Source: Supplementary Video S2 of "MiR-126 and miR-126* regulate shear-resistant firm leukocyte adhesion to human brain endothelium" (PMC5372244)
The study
The authors change the levels of miR-126 and miR-126* in a human brain endothelial cell line (hCMEC/D3), pass leukocytes over the cells in a flow channel, and count those that stay attached.

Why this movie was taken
It is one of a pair, control (scrambled Pre-miR) and Pre-miR-126 (raises miR-126). The supplement says this one is Pre-miR-126, but the main text cites S2 as the control, so the treatment is uncertain. The hCMEC/D3 monolayer (spindle-shaped cells) was transfected and treated with TNFα + IFNγ (1 ng/ml, 24 h). Unlabelled peripheral blood mononuclear cells (PBMC; small round cells) from a multiple sclerosis patient flow over it. Single panel, transmitted light, no fluorescence, X10 objective. Flow is 0.5 dyn/cm2 for 5 min, then 1.5 dyn/cm2 for 30 s. Methods give 40 images per min and a field of 640 × 480 µm; no clock or scale bar is printed.

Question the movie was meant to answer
How do the PBMC behave on the endothelial monolayer under flow, and how many, if any, remain attached when the flow is raised?

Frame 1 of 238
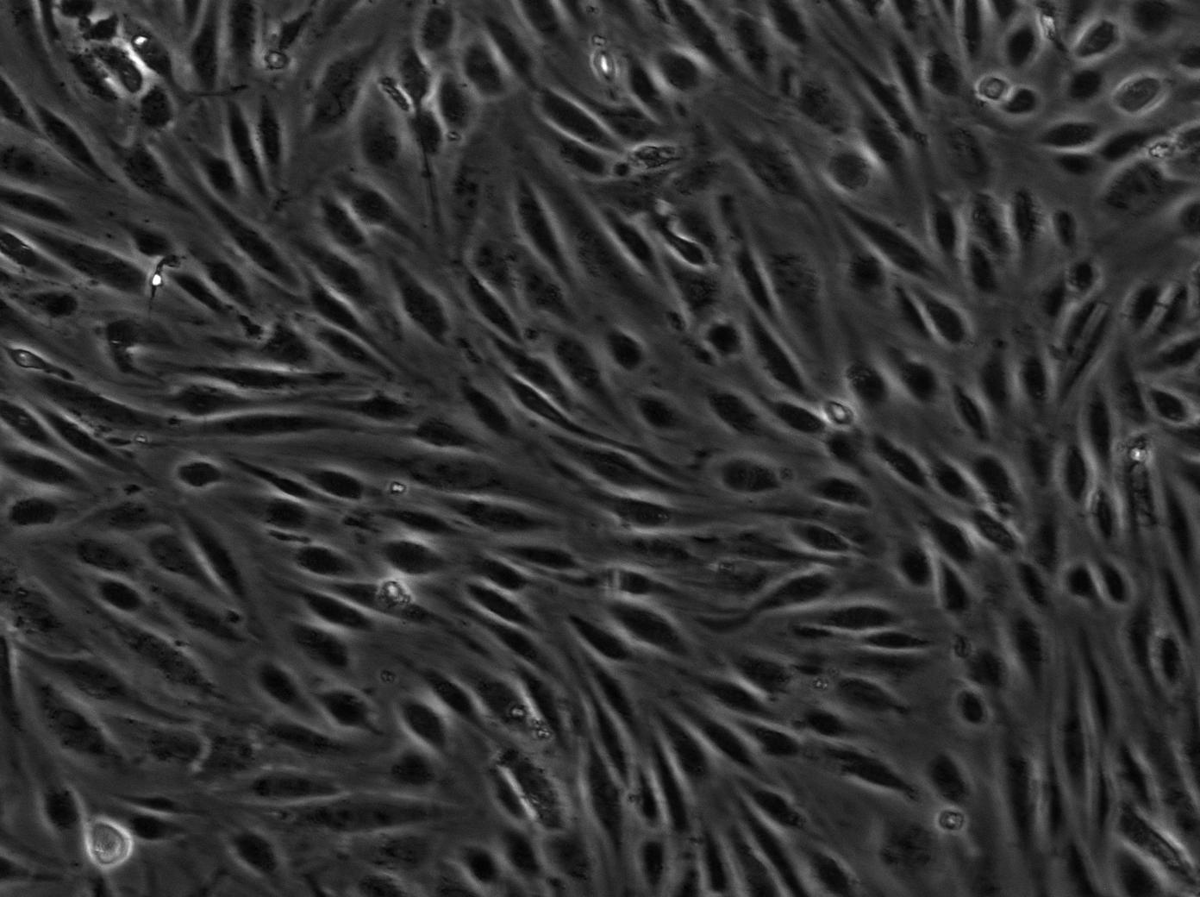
The brain endothelium here is a confluent hCMEC/D3 monolayer, a model of the vessel wall that normally keeps most leukocytes out of the brain. Its spindle-shaped cells lie edge to edge in locally aligned swirls, with no large gaps, so the sheet appears to have survived transfection and 24 h of TNFα + IFNγ largely intact. In other work, these cytokines make endothelium display E-selectin, VCAM-1 and ICAM-1 and release chemokines. Selectins, and VCAM-1 through α4β1 integrin, slow passing leukocytes; chemokines then activate their integrins, which grip VCAM-1 and ICAM-1 firmly enough to resist flow. miR-126 is known to repress VCAM-1, so raising it should leave fewer holds, but whether this monolayer received Pre-miR-126 or the control is uncertain. None of these molecules is visible in this unlabelled movie.

The patient's PBMC will test the surface: low shear gives them time to bind, and the threefold rise then challenges those bonds. For now the endothelium is essentially bare. The few scattered small, refractile round bodies could be early PBMC, but some are irregular or granular and are probably dying endothelial cells or fragments. Only their later movement can distinguish them, so they form the baseline against which new arrivals must be counted.

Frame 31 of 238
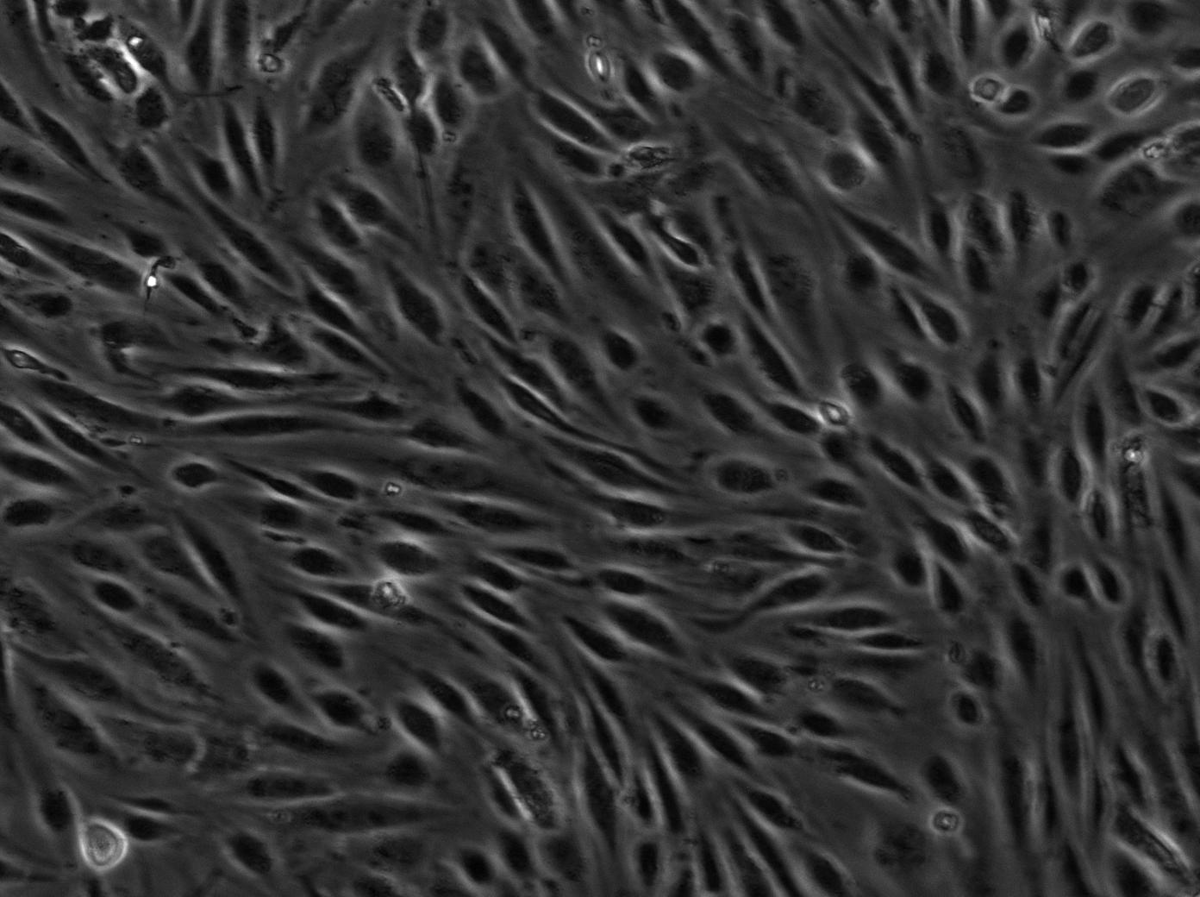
The endothelium is still holding its sheet and has not visibly captured a wave of PBMC. By the stated imaging rate, about 45 s have passed, so this should still be the low-shear phase. The conspicuous round bodies, including the bright one wedged among endothelial cells near the middle and the large one at a spindle cell's edge, keep their places relative to their neighbours without rolling, crawling or flattening. That favours their being rounded or dying endothelial cells, or cells attached earlier, rather than PBMC being slowed by the flow. A few faint small bodies may differ, but none can be followed through a clear arrest.

The lack of arrivals does not yet show that the surface is poorly adhesive: PBMC may not have reached this field, or may pass too quickly to be caught at 1.5 s intervals. The spindle cells neither retract nor open gaps, so low shear does not visibly disturb their junctions or their grip on the substrate.

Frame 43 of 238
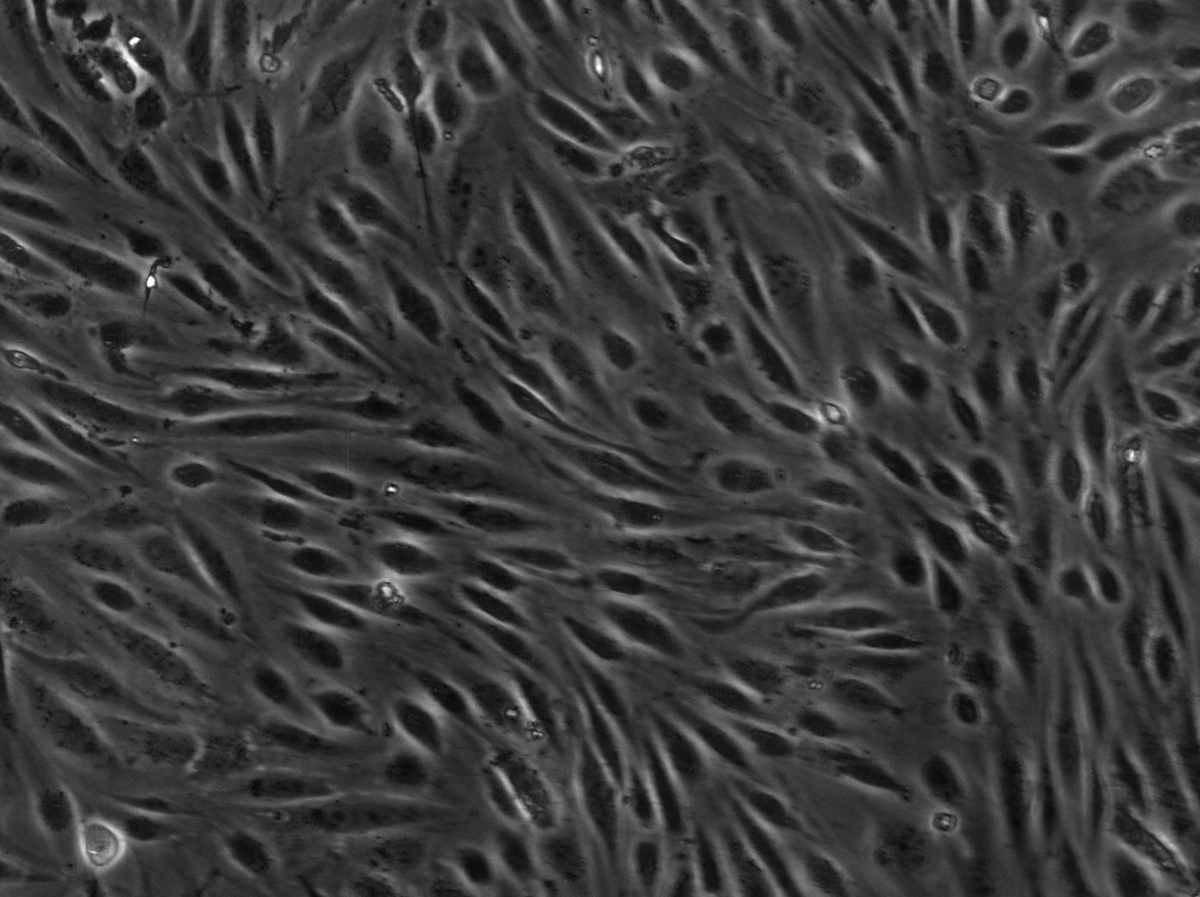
The endothelium has still not visibly captured any PBMC about 18 s later, and the sheet remains closed. The round bodies and fragments from the baseline keep their positions among the same spindle cells. They neither roll, spread nor detach, so whatever holds them withstands this low shear. Some small bodies look crisper, but a slight focus change could explain that, so I would not count them as arrivals.

The PBMC suspension is probably only now arriving. The whole field has brightened by about 15% since the last frame, starting abruptly, as light scattered by many out-of-focus cells above the endothelium would do, although a lamp or focus change could also contribute. A few very faint, narrow streaks appear in single frames and are gone in the next; these may be the first PBMC passing without binding. At 0.5 dyn/cm2, a cell free of the wall would probably travel a few hundred micrometres between images, so it could blur and appear only once. Selectin-mediated rolling is much slower and should leave the same cell visible in successive frames, which I do not see. Few arriving cells and poor capture both remain possible.

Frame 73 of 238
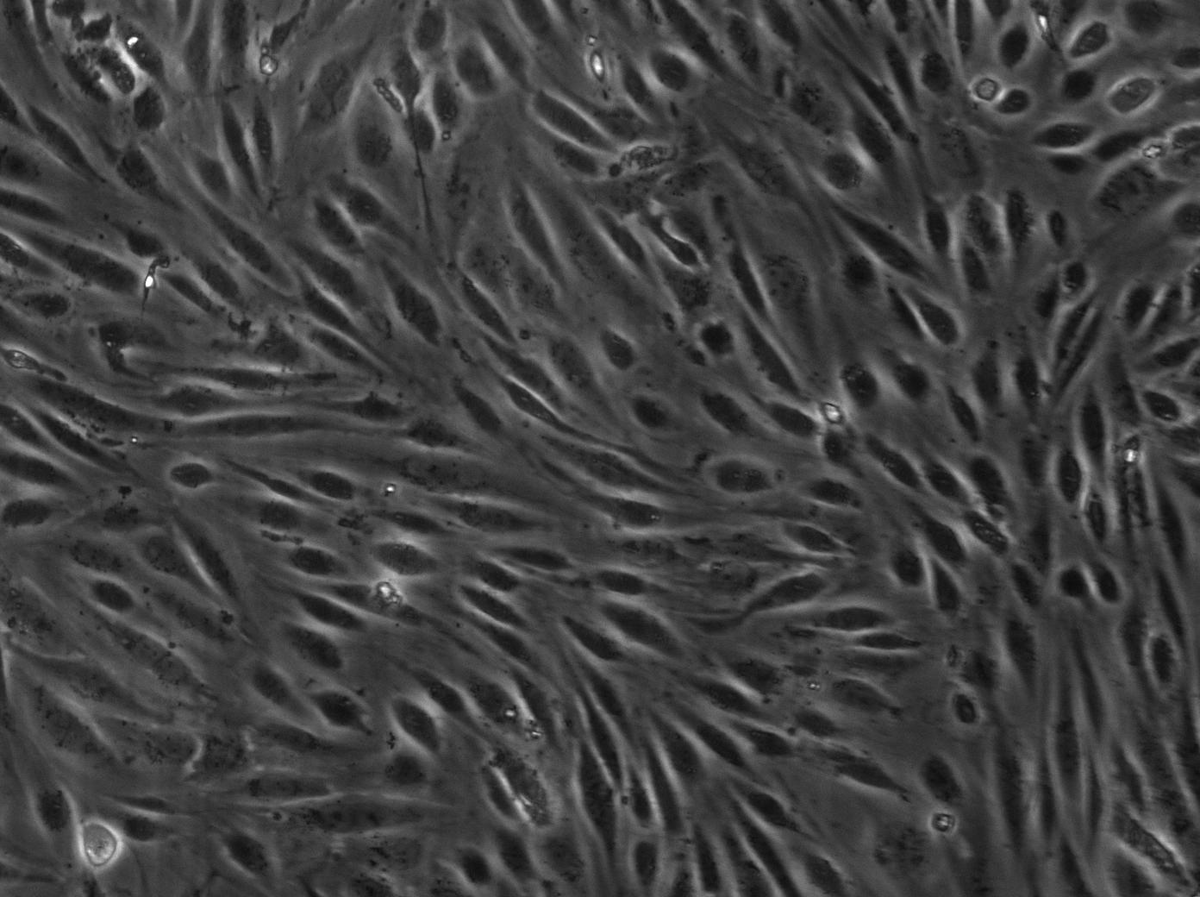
PBMC are now reaching the endothelium and passing over it without being captured. Isolated narrow streaks, all parallel, cross the spindle cells whatever their local alignment, and none leaves a cell behind.

One bright, compact PBMC can be followed between two images. It lies over the central endothelium and, 1.5 s later, about 220 µm farther along the same line over the lower swirl, so the flow runs from the upper edge toward the lower edge and this cell moves at about 150 µm/s. By my estimate that is roughly how fast an unbound cell of this size should drift close to the wall at 0.5 dyn/cm2, so no bond needs to be slowing it. Its mark is nevertheless only about 20 µm long. A short bright mark therefore means a cell near the wall, not necessarily a tethered one, and the faint streaks of 50-75 µm are probably faster cells higher in the flow.

No new round cell appears on the endothelium after about 45 s more of what should still be low shear. The baseline bodies stay put and the sheet remains closed. Contacts that form, if any, are not maturing into visible arrest, but few cells have passed, so weak adhesiveness is not yet established.

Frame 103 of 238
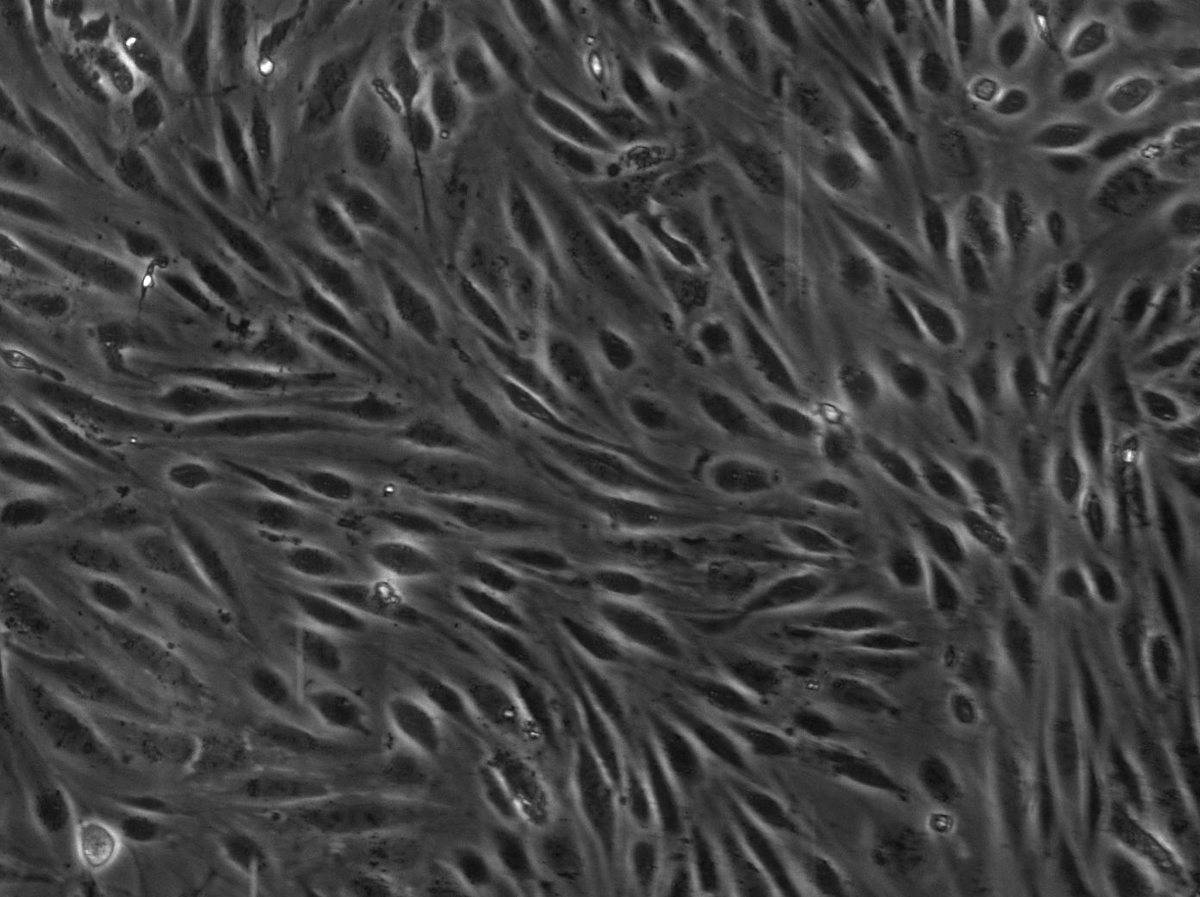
PBMC are now reaching the endothelium in greater numbers, but none shown here makes a stable arrest. Up to several parallel streaks now appear at once, all along the same axis regardless of how the spindle cells lie. This strengthens the reading that they are cells smeared by flow, and makes a lack of supply a weaker explanation for the bare surface.

The PBMC travel at different speeds: some streaks are faint and about 60-105 µm long, others about 40 µm. During the interval, one cell over the lower swirl left a bright mark only about 20 µm long. It was not tethered, however: one image earlier what appears to be the same cell lay almost 290 µm upstream on the same line, so it was moving at about 190 µm/s. That fits unbound drift along the wall, where the flow is slowest.

One baseline body near the upper left now looks rounder and brighter. It brightened gradually over many images without moving, so it is not an arrival; a dying endothelial cell or fragment rounding up would do this. The monolayer stays closed.

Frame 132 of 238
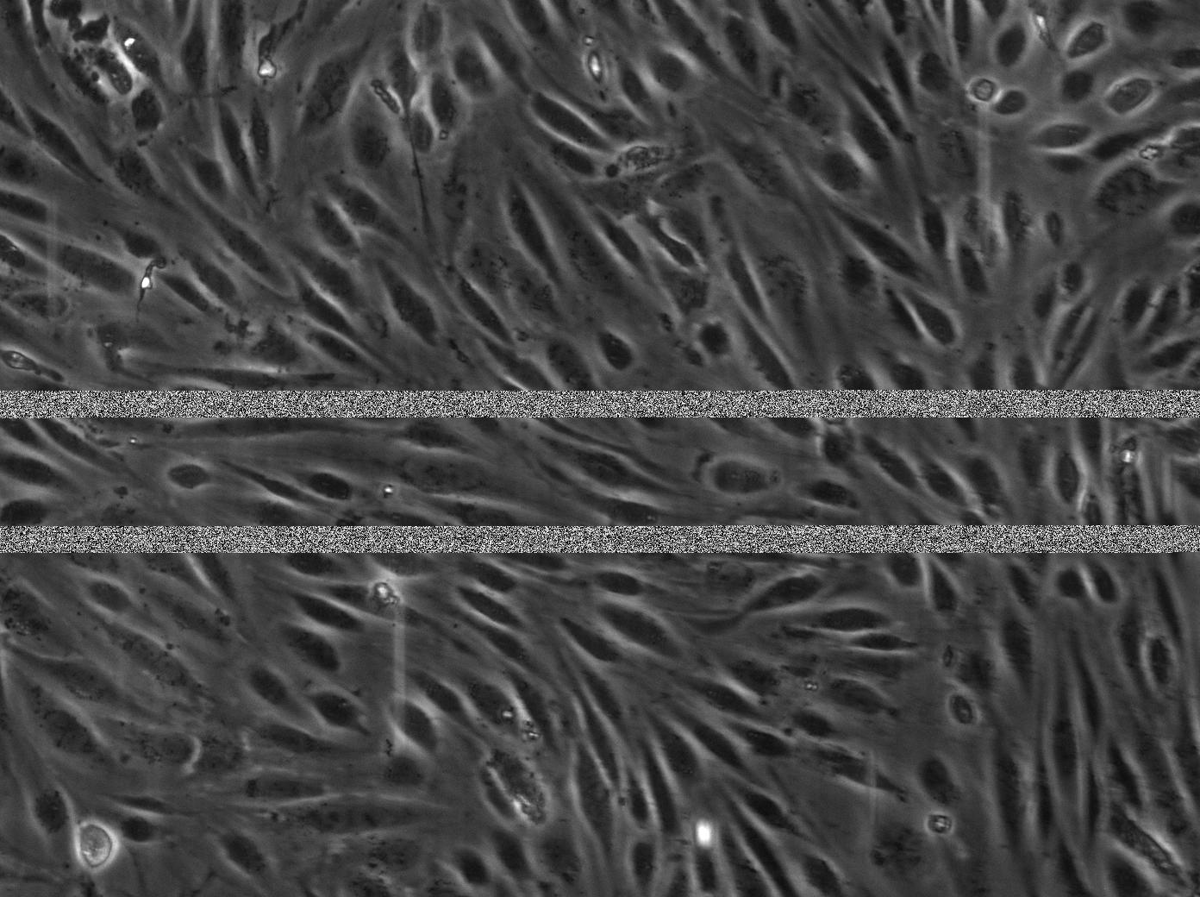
The endothelium is now meeting a steadier supply of PBMC, but still lets them pass. Parallel streaks recur over about 44 s, peaking partway through when perhaps eight cells crossed at once. All those cells were gone soon afterward, so PBMC reaching this surface still pass without a lasting bond.

A compact, very bright body over the spindle cells of the lower swirl looks at first like a capture. It is only slightly elongated along the flow axis, while neighbours smear over about 80 µm. Yet a matching cell lies about 190 µm upstream on the same line one image earlier, and about 215 µm farther upstream in the image before that. It is therefore probably one PBMC crossing the field at 125-145 µm/s, much like the unbound near-wall cell timed earlier. Its short mark reflects the slow flow at the wall rather than a selectin or α4β1-VCAM-1 bond, although a contact much briefer than 1.5 s would escape notice.

Baseline bodies and monolayer look unchanged where visible; two bands of image noise could hide attached cells.

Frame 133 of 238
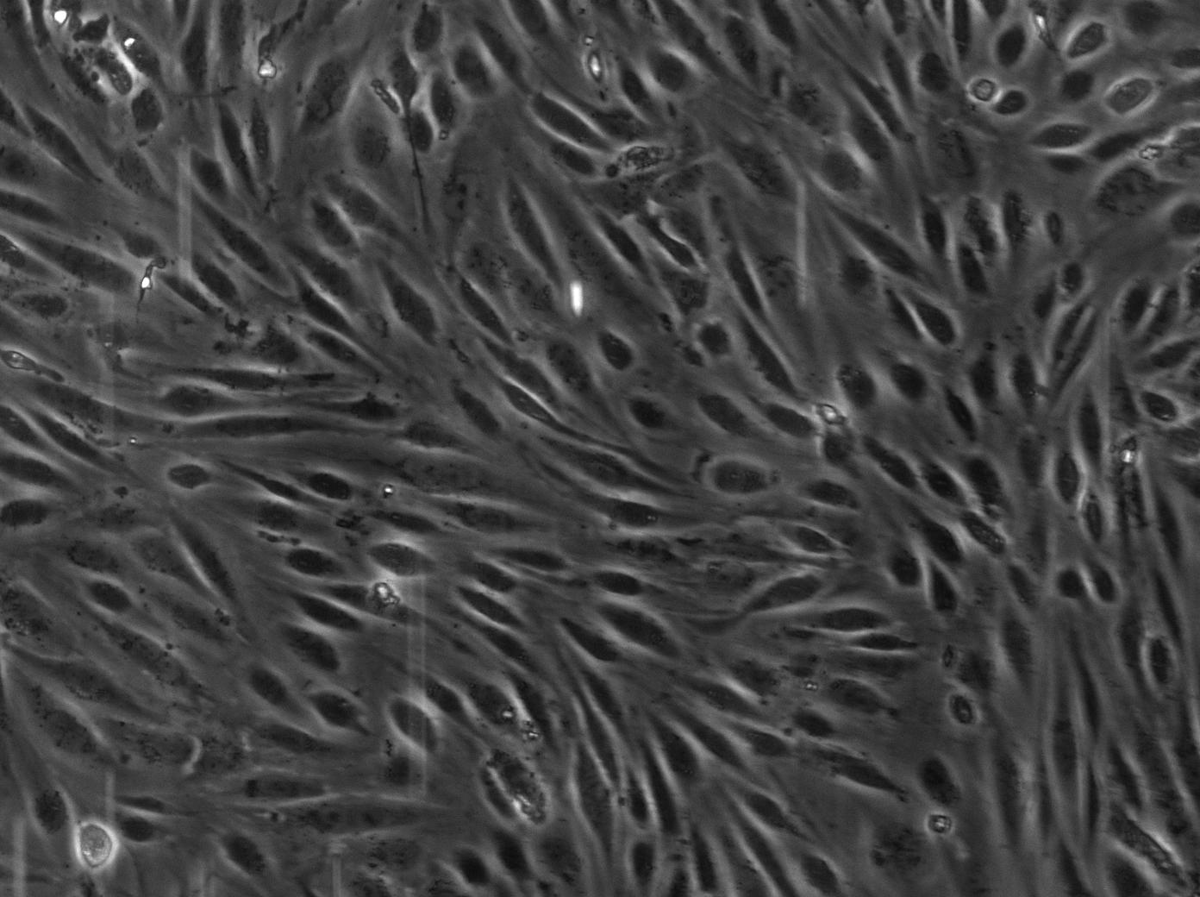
The endothelium did not hold the bright cell from the last frame. It is gone about 1.5 s later, as expected of a PBMC already drifting along the wall toward the lower edge. A similar bright cell now appears over the spindle cells above the centre. It lies about 70 µm to the side across the flow axis, so it is a different PBMC. Its mark is roughly 20 µm long, against 60-80 µm for the fainter streaks around it, which is the form left by the near-wall cells already timed at well over 100 µm/s. It is therefore probably another cell skimming the wall, with no bond needed to explain its speed.

One better candidate for capture is a small, bright body among the granular cells at the upper left, absent a frame ago. It is about 7 µm across with no smear along the flow axis, so unlike the skimming cells it hardly moved during the exposure and was probably held for at least that moment. Only persistence would show arrest.

With the noise bands gone, the previously hidden endothelium is closed and shows no cluster of attached PBMC.

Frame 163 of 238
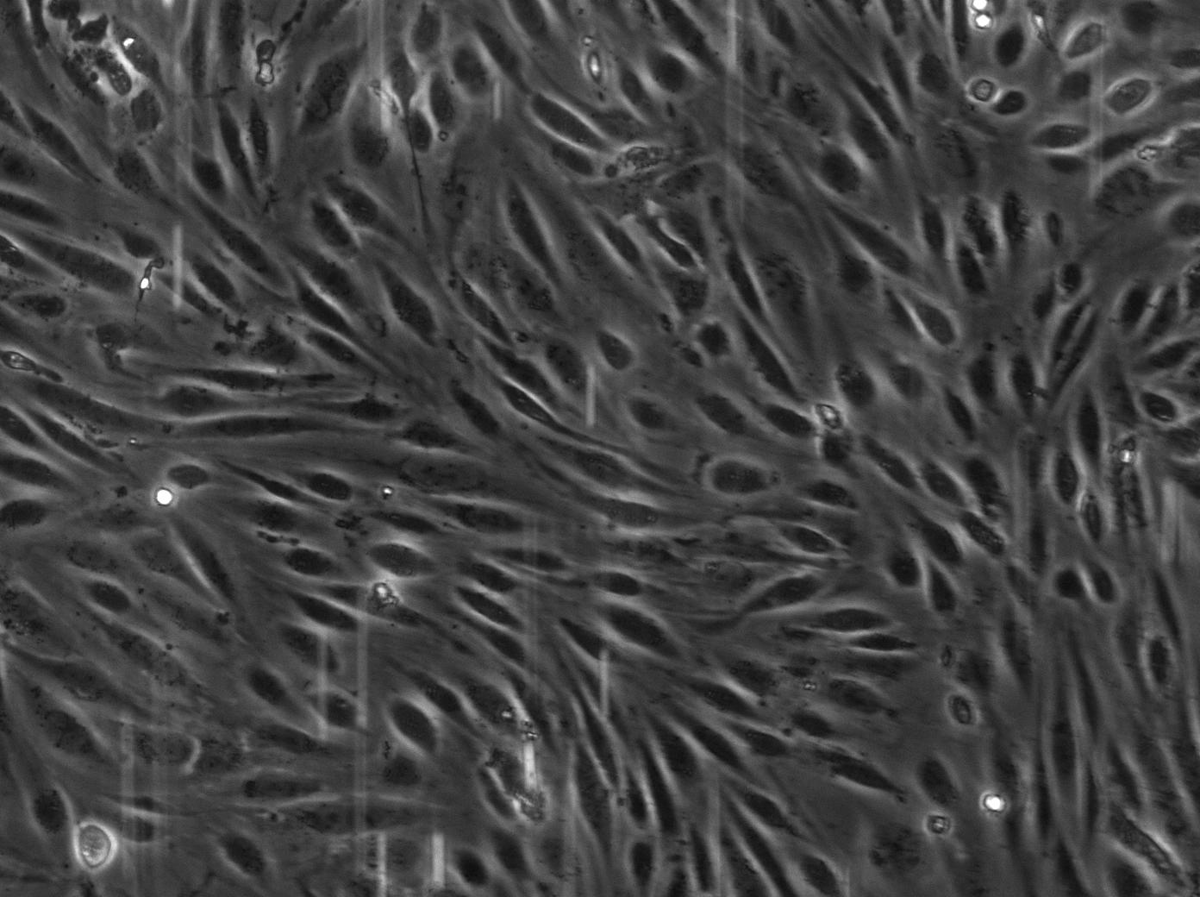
The endothelium has now made its first convincing captures. A PBMC on the lower-right endothelium has kept its place for about 42 s, and another beside a spindle cell on the left for about 27 s. Two more bright bodies, touching at the upper edge and aligned with the flow, are also new. Both appeared in the same image, so they probably arrived together or within about 1.5 s of each other.

The left-hand PBMC was absent in one image and in place in the next, with no long roll beforehand. It then yielded only 1-2 µm downstream, even as another cell passed close by. Going from free drift to such stillness suggests activated integrins, probably α4β1 on VCAM-1 or LFA-1 on ICAM-1. The held cells remain round and refractile, so they have not visibly spread or begun to cross.

Capture is still rare, and many PBMC streak past. The upper-left candidate shows what failure looks like: it shifted about 40 µm in the next 1.5 s, far less than free drift, and then ran off at about 120 µm/s, as if a brief bond had let go. The monolayer remains closed, and the higher shear has yet to test these bonds.

